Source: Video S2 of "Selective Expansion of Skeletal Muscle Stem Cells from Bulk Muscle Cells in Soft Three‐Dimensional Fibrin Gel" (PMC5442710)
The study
The authors grow mouse hindlimb muscle stem cells (satellite cells) on Matrigel or in fibrin gel, and test whether the cultured cells keep the properties of freshly isolated ones.

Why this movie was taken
It belongs to the test of differentiation in vitro. Cells were plated in Matrigel-coated wells and kept in low-serum fusion medium (DMEM with 2% horse serum) for 3 days to form multinucleated myotubes. Video S2 shows myofibers derived from freshly sorted stem cells, the control; its companion, Video S1, shows those from stem cells first expanded in fibrin gel. Single panel, transmitted light, apparently without any fluorescent marker; black bars at the sides are not part of the image. The printed scale bar reads only "100 pixel"; its length in µm, the frame interval and the exact day of filming are not stated.

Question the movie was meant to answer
Are the myofibers formed in this culture functionally contractile or not?

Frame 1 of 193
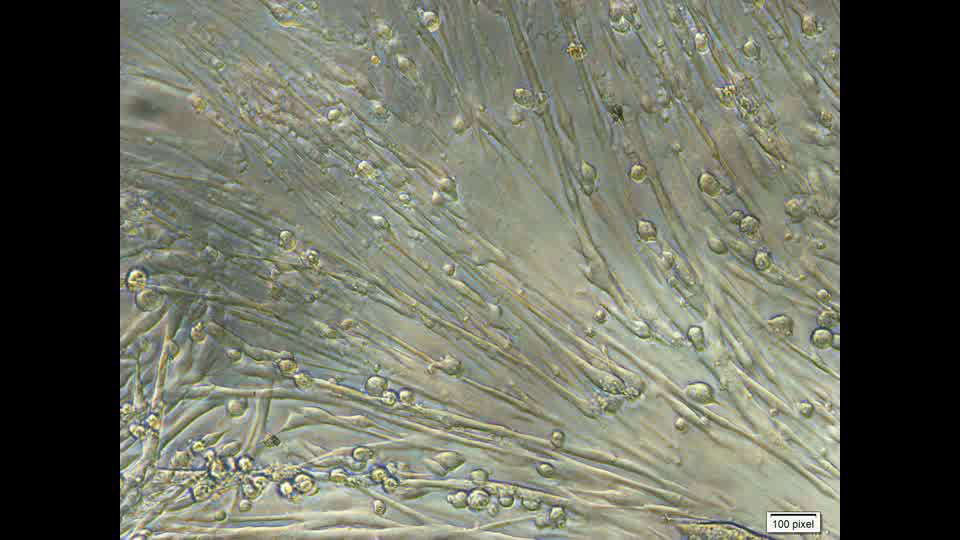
The satellite-cell progeny here have left the proliferative state and built a dense sheet of long, thin myotubes, many running side by side in fans that converge or cross. In muscle cultures generally, low serum withdraws mitogens, myoblasts exit the cell cycle under MyoD and myogenin, align and fuse, and the shared cytoplasm assembles sarcomeres along with the membrane system that triggers them. In a mature tube, depolarization opens the sarcoplasmic reticulum through the L-type channel–ryanodine receptor coupling; calcium then frees actin for myosin, and reuptake by SERCA relaxes the tube. Cultured myotubes have no nerve, so any twitching would probably arise from spontaneous depolarization or calcium release.

The smooth, parallel, slender outlines fit fused, elongated tubes, although nuclei and striations cannot be resolved in this unlabelled transmitted light, so fusion and sarcomere assembly are inferred. Rounded cells, single or clustered, sit on and between the tubes; they are probably unfused, loosely attached or dying cells, and the dark granular clumps are likely dead-cell remnants. These passengers may reveal movement of the tubes beneath them.

A single frame shows differentiated form but not function: contraction needs repeated shortening and recoil, with tubes pulling on their neighbours and attachments, which the coming frames can test.

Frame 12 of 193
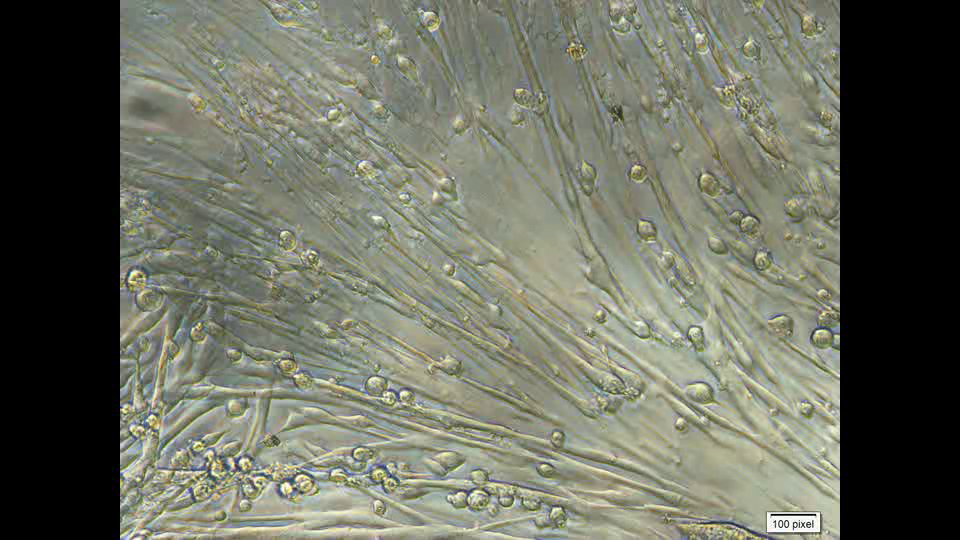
The steep myotubes twitch: near the end of this interval, at frame 11, they shorten and have recoiled by frame 12. The debris-laden tubes are drawn along their own axis by roughly a tenth of a rounded cell's width. On the neighbouring thick tube, the lone round rider and the branched junction move toward each other, as expected when the stretch between them contracts. The cell-bearing edge of the central fan and the outer ends of the steep tubes move in the same frame, and the clump where the fan converges is tugged slightly. The transverse tubes and the crowded corner stay still, so neither a shift of the dish nor video compression explains it.

A fast pull with full recoil is what a calcium release followed by SERCA reuptake would produce, so these tubes probably already have working sarcomeres and release machinery, though calcium is not imaged here. Several domains moving at once could mean shared excitation or passive dragging by a few active tubes. The twitch is at full size in just one frame, so the frame interval is probably about as long as a twitch, and others may fall between frames.

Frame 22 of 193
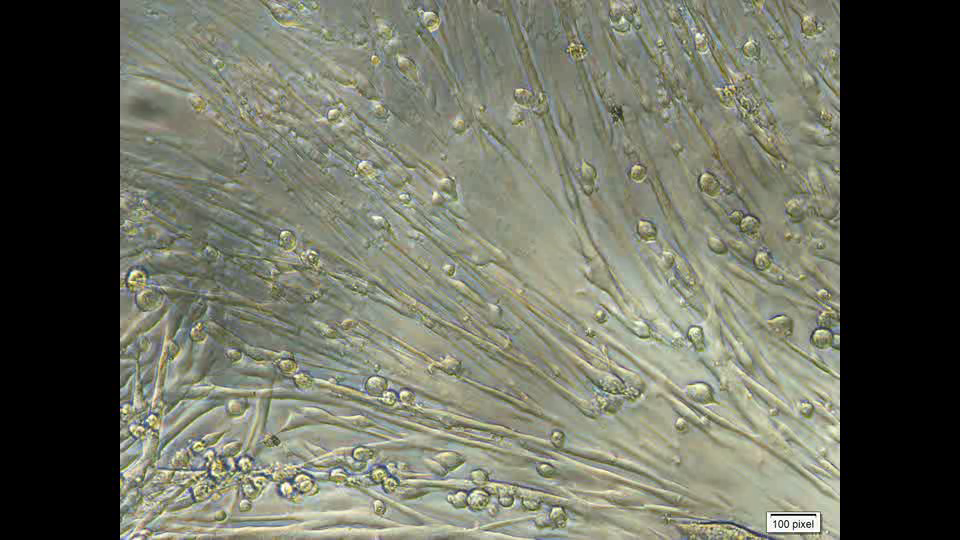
The steep myotubes twitch a second time, at frames 17–18, and are back at rest by frame 19. Again the debris-laden tubes are pulled along their axis, and the branched junction and the lone round rider above it draw together. This time the pull is narrower: the cell-bearing edge of the central fan and the outer ends of the steep tubes move only about half as far as in the first twitch. Frames 17 and 18 are nearly the same picture shown twice, so they do not show a held contraction.

A repeat along the same axes is what separates contraction from random jostling. The smaller spread suggests either that fewer tubes were recruited, with the outer ones merely dragged, or that this frame caught the same kind of twitch at another moment, before the outer tubes had pulled. No nerve is known to be present and no stimulus is stated, so the tubes are probably reaching threshold by themselves. The transverse tubes again stay still, either not excited or held firmly by their Matrigel attachments.

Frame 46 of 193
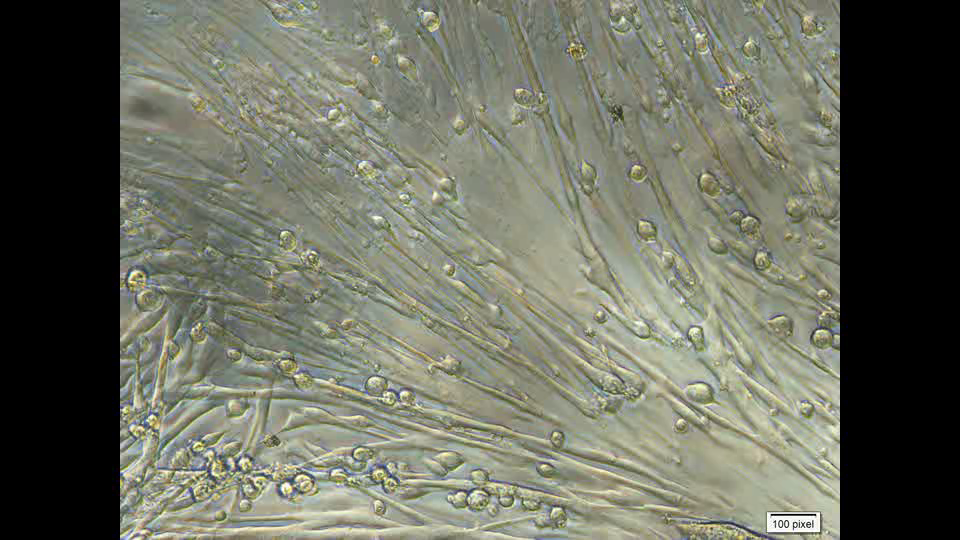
The steep myotubes rest for most of this interval and twitch once, at frame 41, recoiling by frame 42. The movement is broad, as in the first twitch: the debris-laden tubes, the branched junction, the outer ends of the steep tubes and the cell-bearing edge of the central fan all shift in the same frame, each in nearly the direction it took before. In the crowded corner, where tubes cross at steep angles, the crossings and the rounded cells strung along the tubes keep their spacing.

The repeated pattern points to a fixed set of contracting tubes with fixed attachments. Mature skeletal fibres are electrically independent, but nerve-free rat myotubes in culture fire spontaneous, concomitant bursts from about day 3–4, possibly because unfinished fusion leaves them coupled (PMC5095645). Coupling of that kind could recruit the steep tubes and fan edge together here; mechanical drag through shared contacts could also carry some of the movement. The silent corner shows that whatever links these tubes does not drive the whole sheet.

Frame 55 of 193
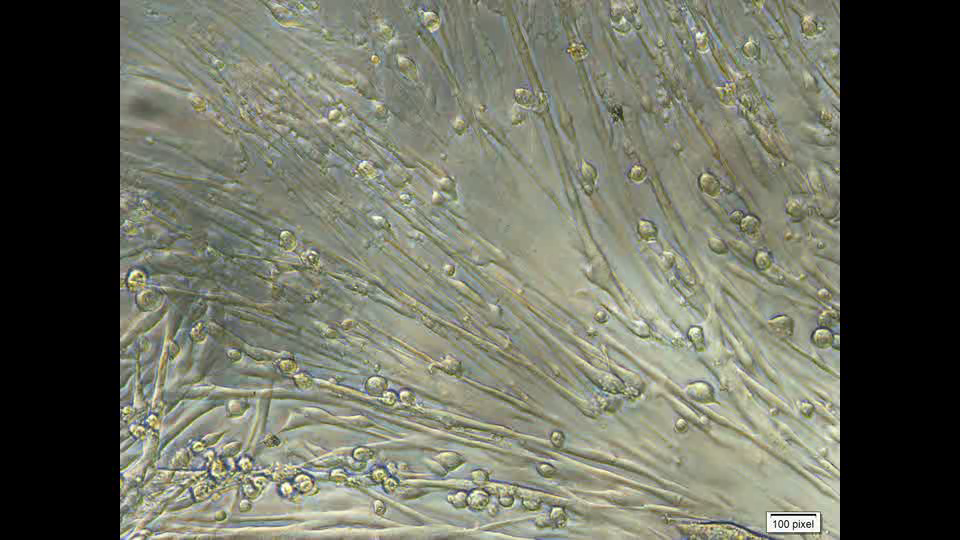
The steep myotubes end this interval in a twitch. They rest until frame 54, and at frame 55 the debris-laden tubes slide along their axis while the branched junction is drawn toward the lone round rider above it. The recruitment resembles the second twitch: the central and debris-laden steep tubes pull strongly, the outer ends and the fan edge less so. In the crowded corner, the crossings and attached cells keep their spacing, so the pull does not reach that far.

The tubes go from rest to a large displacement in one frame step. If the movie played at true speed, that step would be only a few hundredths of a second, which is fast for a young myotube, so the recording is probably sparse or accelerated. The pauses between twitches can therefore not be given in seconds. Irregular pauses fit tubes that drift to threshold and fire on their own better than a regular pacemaker, though twitches missed between frames could make a regular rhythm look uneven.

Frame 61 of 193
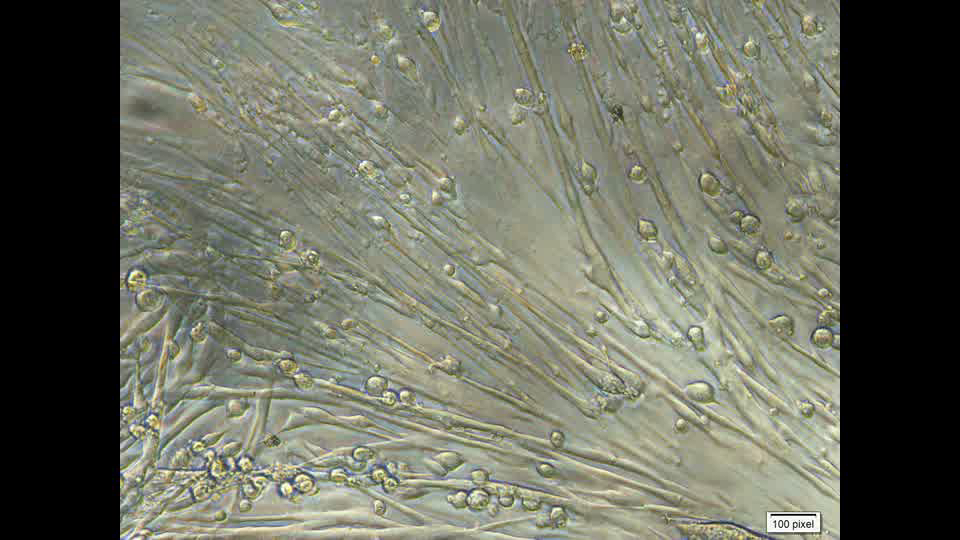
The steep myotubes relax from one twitch and fire again within this short interval. By frame 56 the branched junction and the debris-laden tubes are back at their resting places; at frame 61 they are pulled once more along the same axes. The second pull is broader, taking in the outer ends of the steep tubes and the cell-bearing edge of the central fan. The grainier texture at frame 61 is a compression refresh that happens to coincide, but texture loss alone does not carry riders along a tube.

Full recoil before the next pull means the first contraction relaxed instead of summing into a sustained one. In muscle generally, that requires SERCA to return calcium to its store and stretched attachments to spring the tube back. Two twitches this close, after a much longer pause, show that the resting gap varies a lot. Either excitability fluctuates in these tubes, or some intervening twitches were not caught.

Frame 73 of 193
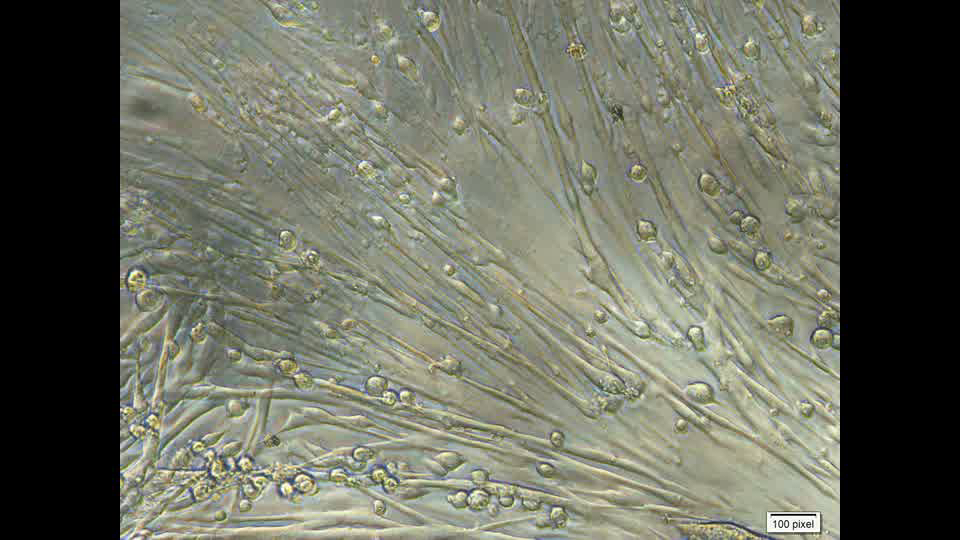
The steep myotubes recoil from the twitch that opened this interval and then rest. By frame 62 the branched junction, the debris-laden tubes and the outer ends of the steep tubes have returned to their places, which is why a few attached cells there differ slightly between the first and last frames. From then to frame 73 no tube visibly shortens. The paired rounded cells and the row lying on the transverse tubes never moved.

The complete return shows that the contractions leave no lasting shortening and that no tube has torn loose, so adhesion to the Matrigel and to neighbouring tubes restores the resting length. During the pause, cytosolic calcium is probably kept low enough for troponin–tropomyosin to block myosin from actin. Since the same tubes have already contracted several times, this quiet is rest between firings and not a sign of immature machinery.

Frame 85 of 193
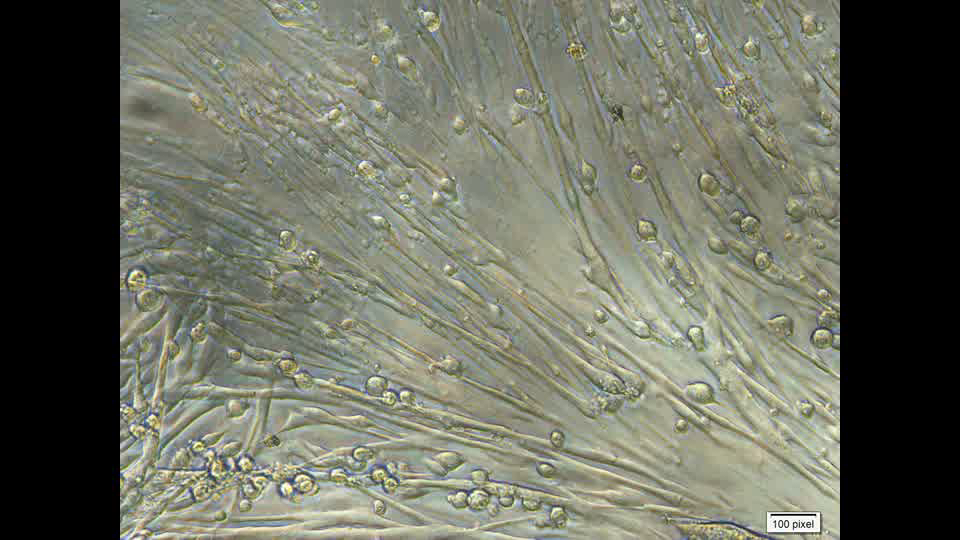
The steep myotubes give their strongest twitch so far at frame 79. The debris-laden tubes slide along their axis by about a tenth of a rounded cell's width, the branched junction is drawn nearly as far toward the lone round rider, and the clump where the fan converges is tugged. All are back in place at frame 80. At frame 81 a weaker, differently placed pull follows: the outer ends of the steep tubes and the cell-bearing edge of the central fan move clearly, while the tubes that dominated two frames earlier move much less.

The two patterns suggest at least two sets of tubes that can contract together or apart. They could be separate, weakly coupled tubes with their own thresholds. Alternatively, the outer set may simply pull later or relax more slowly, so that frames catch different phases of similar twitches. The return to rest between them here favours separate firings. The strength varies too, perhaps because the number of active tubes changes or because a frame can miss the peak.

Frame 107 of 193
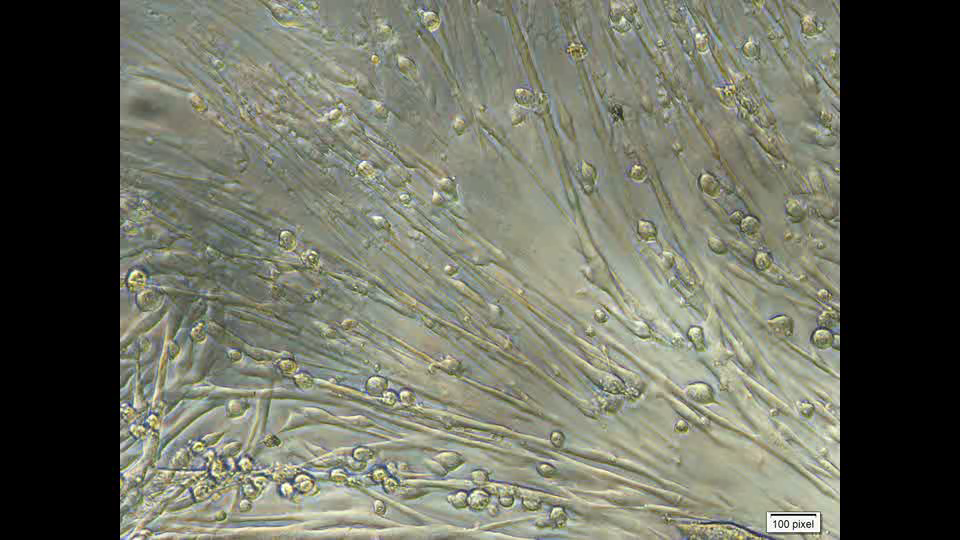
The myotubes go through their longest pause so far, with no sizeable twitch across this interval. At frame 89 the branched junction and the debris-laden tubes make a faint pull along their usual axes, about a fifth of a full twitch, and a similarly faint one may occur near frame 105. On the transverse tubes, the three rounded cells on one long tube, the pair further along and the lumpy cell on a neighbour all keep their spacing.

A faint pull in the familiar directions could be a full twitch caught at its start or end, or a release that recruited only part of a tube. The pause shows that firing in these steep tubes is irregular. Because they contracted repeatedly before it, their sarcomeres and release machinery are not in question; they are probably resting below threshold. For the transverse tubes, which have not moved at all, contractile ability is still untested.

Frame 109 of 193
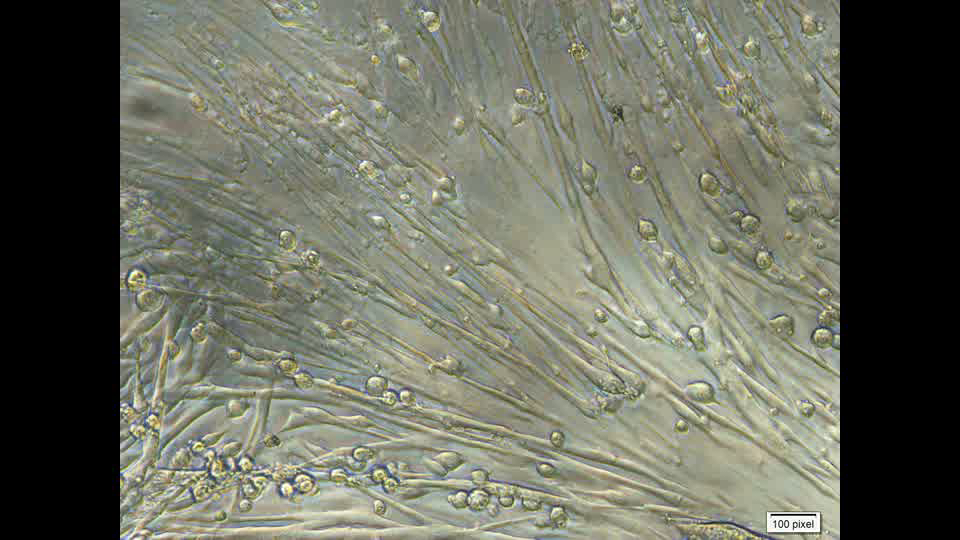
The steep myotubes break their pause with a full twitch at frame 109, after lying at rest at frame 108. The debris-laden tubes slide along their axis by nearly a tenth of a rounded cell's width, and the branched junction is drawn toward the lone round rider above it. The outer ends of the steep tubes and the cell-bearing edge of the central fan move in the same frame. The paired cells and the row on the transverse tubes hold their places, so the whole dish has not shifted.

This is the broad pattern, with both sets of tubes pulling at once. Compression coarsens the texture in this same frame but cannot explain ordered movement along the tubes. The long pause has not weakened the response: the twitch is as large as the earlier broad ones, as expected if the calcium stores are refilled and the sarcomeres are intact.

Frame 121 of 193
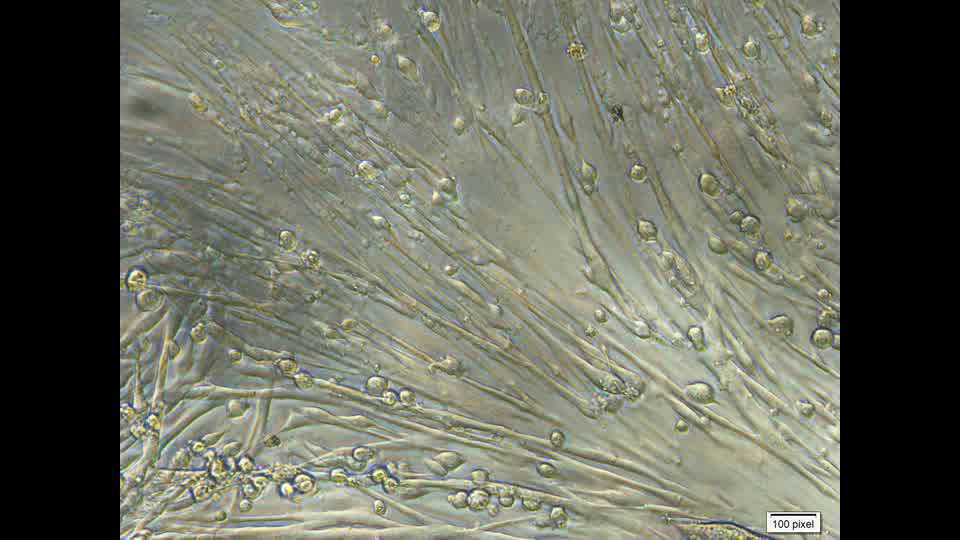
The steep myotubes relax fully by frame 110 and then twitch again at frame 115, returning to rest by frame 116. In the second twitch the debris-laden tubes and the branched junction move along their usual axes, while the outer ends of the steep tubes and the cell-bearing edge of the central fan move only about half as far as in the broad twitches. The clump at the converging ends of the fan is tugged faintly and springs back. By frame 121 all are at rest.

As at frames 55 and 61, two firings come close together after a longer pause. Such pairs might reflect a brief period of raised excitability, for instance a membrane that stays slightly depolarized after the first spike, but no voltage was recorded. The pull does reach into the fan, so its edge is mechanically or electrically linked to the steep tubes. The transverse tubes are not, or are anchored too firmly to show it.

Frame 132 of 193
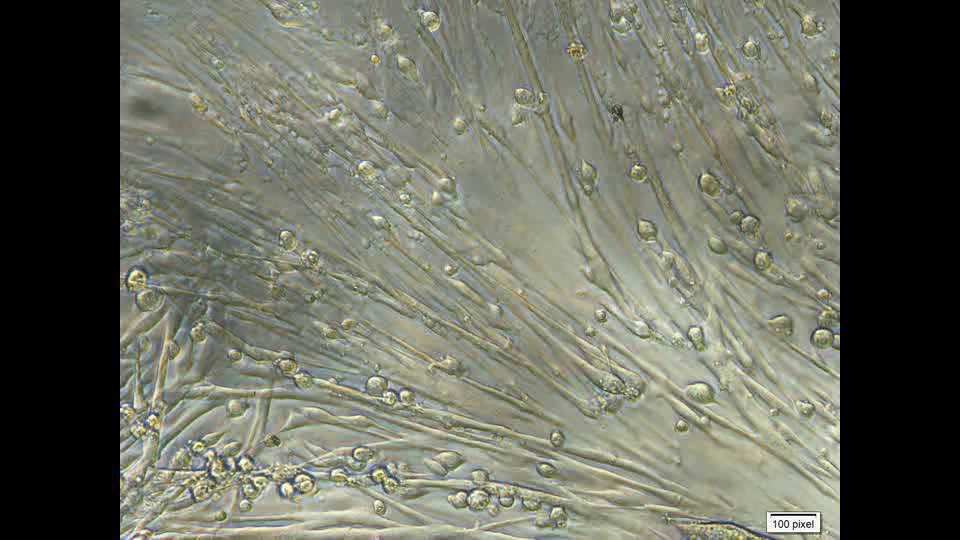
The outer set of tubes gives a weaker twitch late in this interval, at frame 131, and is at rest again by frame 132. The outer ends of the steep tubes and the cell-bearing edge of the central fan move as in the weak pull at frame 81; the debris-laden tubes and branched junction move less than half as far as in a full twitch. A still fainter version may occur at frame 126. The fan's converging clump and the transverse tubes keep their places.

This second appearance of the outer pattern strengthens the idea that these tubes can be active when the central and debris-laden steep tubes are not fully engaged. They may be a separately firing group, or they may stay contracted longer and be caught late in a twitch whose peak fell between frames. Calcium imaging of both groups could separate these. Either way, contraction in this culture is local and graded, not an all-or-none pull of the whole sheet.

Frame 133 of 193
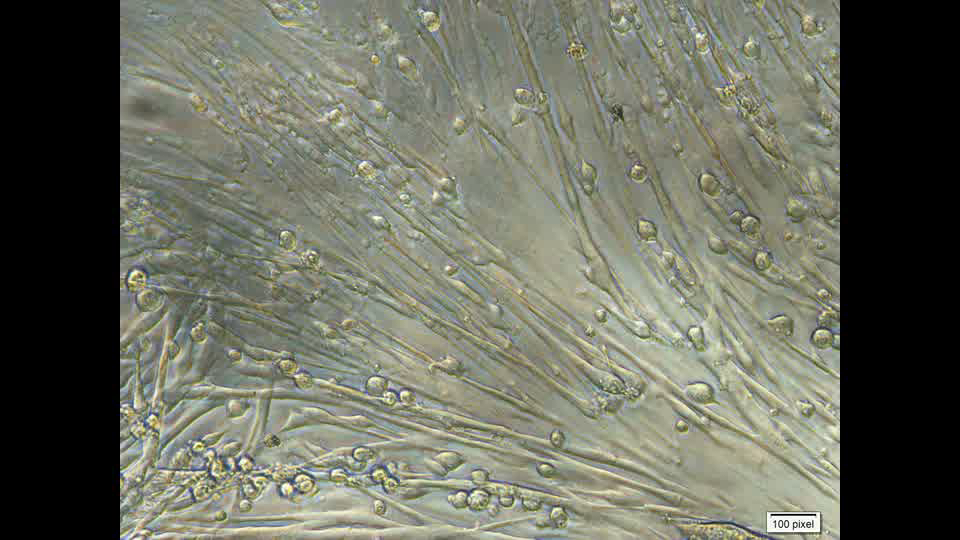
The myotubes are at rest across this single-frame step. The branched junction, the debris-laden steep tubes, the fan's converging clump and the trio and lone round cell on the transverse tubes all keep their places, while fine texture changes in blocks from a compression refresh.

The step shows what a refresh without a twitch looks like: texture changes but nothing is carried along a tube. That makes the twitches seen on other refresh frames easier to trust. The steep tubes are simply between firings, with calcium probably low and cross-bridges blocked.

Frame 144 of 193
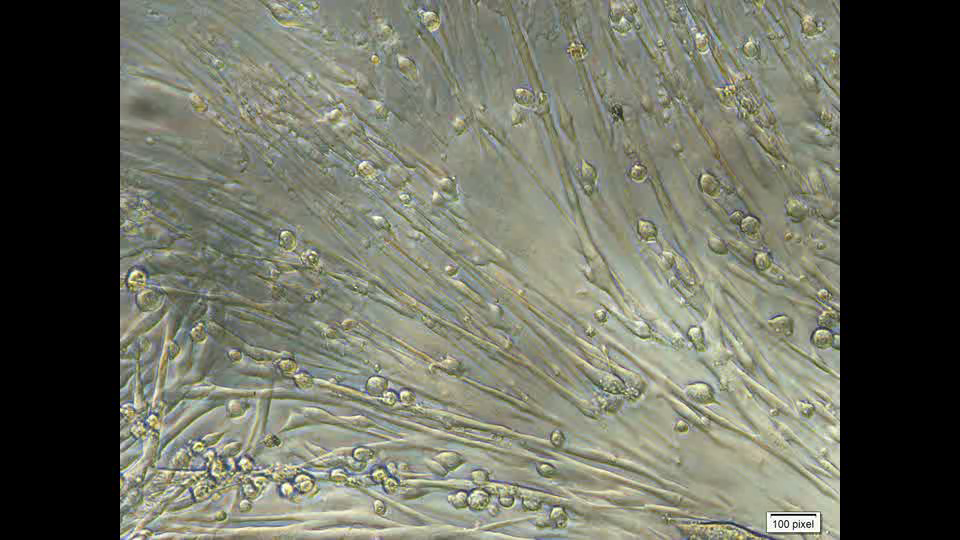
The myotubes rest through this interval, with no sizeable twitch in the steep tubes or the central fan. The spindle-shaped cell on the thick steep tube, the swelling lower on that tube, the paired cells at the fan's edge and the single round riders keep their spacing. At frame 136 the outer set of tubes may pull very faintly, but this is close to the limit of what can be seen.

The pause is one of several between firings, and its length fits the irregular rhythm seen so far. Without a known stimulus, the tubes probably fire only when their own membrane potential or calcium release happens to cross threshold. Complete rest here also shows that the earlier contractions left no lasting contracture, so calcium reuptake and the Matrigel attachments are still holding these tubes at their resting length.

